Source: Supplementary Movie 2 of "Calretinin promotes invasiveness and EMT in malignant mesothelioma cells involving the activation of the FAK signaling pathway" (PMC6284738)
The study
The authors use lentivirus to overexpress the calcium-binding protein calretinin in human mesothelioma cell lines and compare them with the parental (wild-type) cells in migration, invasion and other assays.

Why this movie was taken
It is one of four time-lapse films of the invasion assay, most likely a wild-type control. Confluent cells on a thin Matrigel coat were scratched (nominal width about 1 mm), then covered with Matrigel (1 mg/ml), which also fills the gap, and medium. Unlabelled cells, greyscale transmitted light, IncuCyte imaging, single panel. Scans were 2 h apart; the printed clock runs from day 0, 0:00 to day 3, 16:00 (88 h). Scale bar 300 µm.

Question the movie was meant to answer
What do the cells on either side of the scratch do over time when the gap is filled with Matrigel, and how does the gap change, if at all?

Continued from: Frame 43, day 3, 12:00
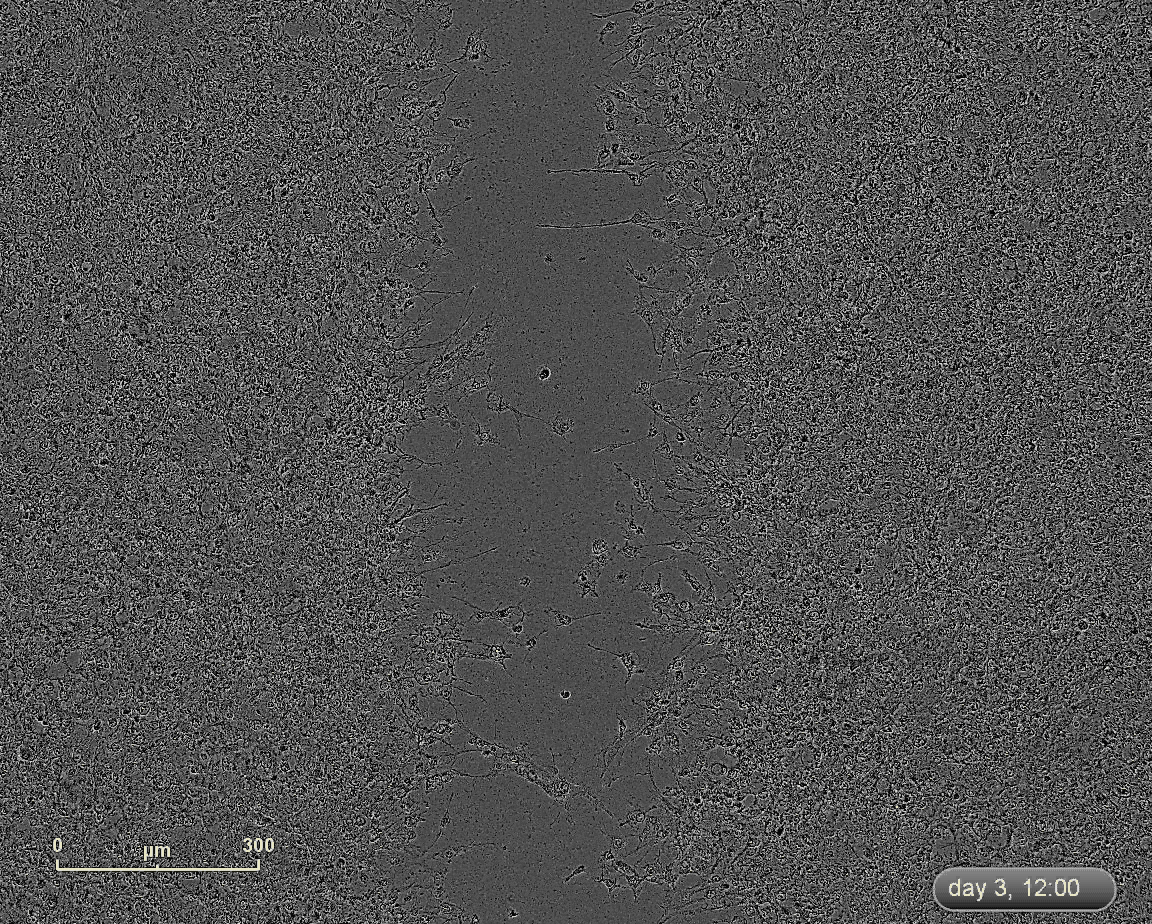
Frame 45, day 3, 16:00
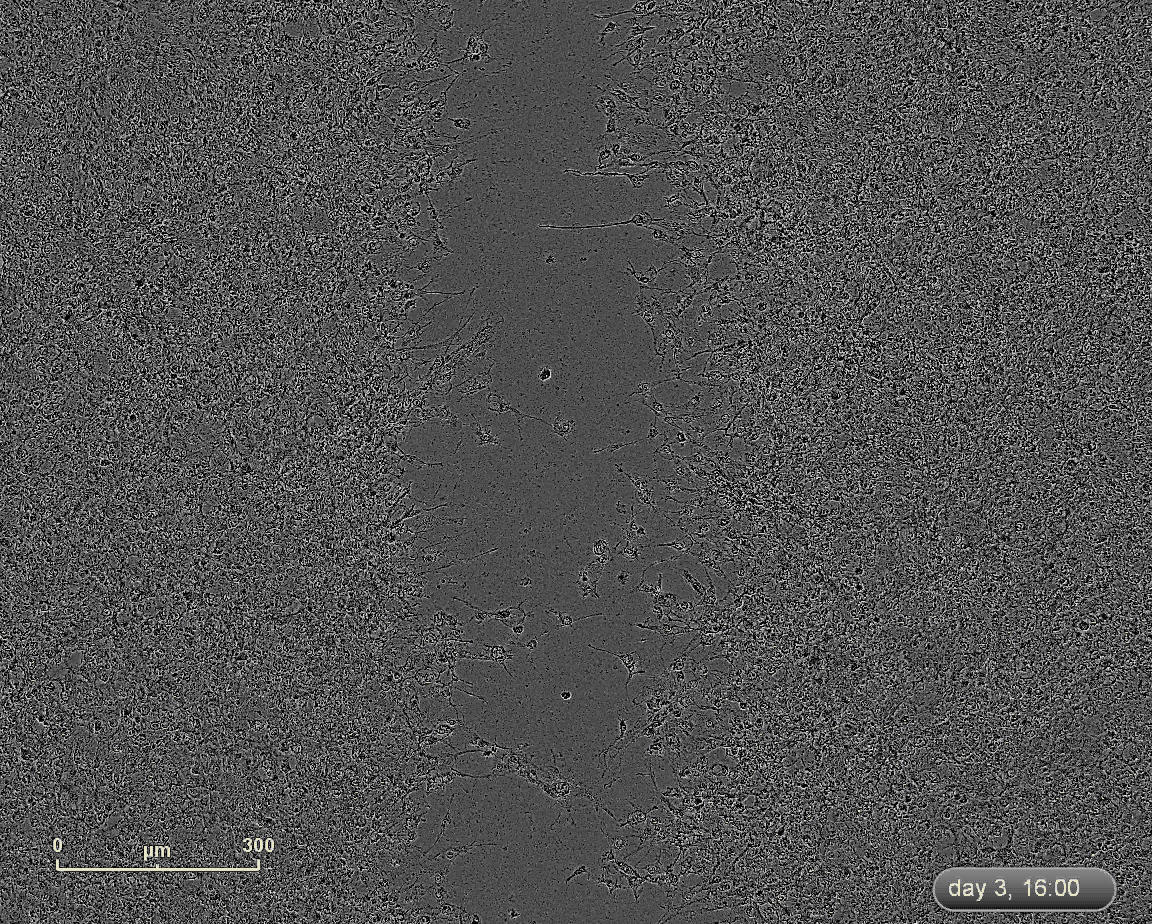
The cells remain arrested to the end of the film, with only a small further loss at the front. One of the faster sheet's two long arms keeps its length to about 14:00, then loses roughly 25 µm from its tip by 16:00, while its neighbour is unchanged. A process left unmoved for hours and then shortened within one scan suggests that a residual adhesion gave way or the tip broke off. Active retraction by a surviving cell is possible, but its cell body does not advance. The beaded lower strand still reaches the opposite sheet only through a thin process, and neither sheet shows a sustained change in its granular texture.

Over 88 h, the sheet edges narrowed the gap from just under 600 to about 400 µm, nearly all in the first 24 h, and leading cells reduced the clear space to about 250 µm by 36 h, without closing it. These cells can therefore advance into Matrigel, but the film cannot separate proteolytic invasion from squeezing through the gel, nor show what stopped them.

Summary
Mesothelioma cells invade a Matrigel-filled scratch from two facing sheets, probably by integrin- and actin-driven protrusion, with proteolysis or squeezing unresolved. At 0:00 the margins are straight, just under 600 µm apart, and many cells are rounded. Within 2 to 6 h they spread, and from about 4 h edge cells extend thin processes. By 24 h spindle-shaped leaders and followers form ragged fronts and the dense sheet edges are about 400 µm apart; one sheet leads, while the other joins broadly from about 16 to 20 h with needle-like protrusions. The sheet edges then stop, but leaders narrow the clear space from about 320 to 250 µm by 36 h, as cells within the sheets rearrange ever less. Some leaders keep stretching until about 48 h. From about 40 h a stranded group rounds up and fragments, and by about 52 h both sheets have turned granular; front cells shrink around persistent processes, probably because they are dying. To 88 h the sheet pattern is nearly frozen, with only small losses at the front. Stranded cells multiply early, at least one by apparent division; division within the sheets could not be followed.

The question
Cells on both sides invade the Matrigel, unevenly, as spindle-shaped leaders and multicellular strands. They narrow the gap from just under 600 to about 400 µm between sheet edges, and about 250 µm between leading cells, but never close it. Thin processes from the two sides meet or overlap at one strand from about 32 h, yet no cell body crosses. The frames at 0:00, day 1, 0:00 and day 1, 12:00 show the advance; those from day 2, 0:00 to day 3, 16:00 show the stall and deterioration. The movie answers clearly how the gap changes, but only partly what the cells do, because digestion, squeezing and death cannot be distinguished directly. Stranded cells, which also multiply, inflate apparent reach. The cell line is uncertain, and this film alone cannot show any effect of calretinin.

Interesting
1. The sheets deteriorate almost together, after invasion has stalled, and then freeze. Shared nutrient loss or acidification could explain this, so late gap width may reflect survival more than invasiveness. In one companion film of the assay, the sheet pattern changes abruptly at about 46 to 48 h, cells become more mobile again and the gap closes. A medium change there would fit, but none is documented, and its cells may be a different line. I am confident of the decline and arrest, less of death, and unsure of the cause. Viability and caspase dyes, medium replacement and lower seeding density would test it.

2. One sheet advances about 130 µm in the first day and the other about 40 µm, though both presumably contain the same cells; afterwards their leaders advance about equally. Local density, scratch damage or gel thickness could cause the delay. The asymmetry is clear, but may be chance in one well. Replicate scratches with labelled gel and measured edge density would help.

3. Some long processes keep nearly constant length for 24 h or more while their cell bodies stay put and become granular. They are probably passive, matrix-anchored remnants, which could be mistaken for active invasion; my confidence is moderate. Live actin and membrane markers, with laser cutting to test tension, could distinguish remnants from slow protrusions.

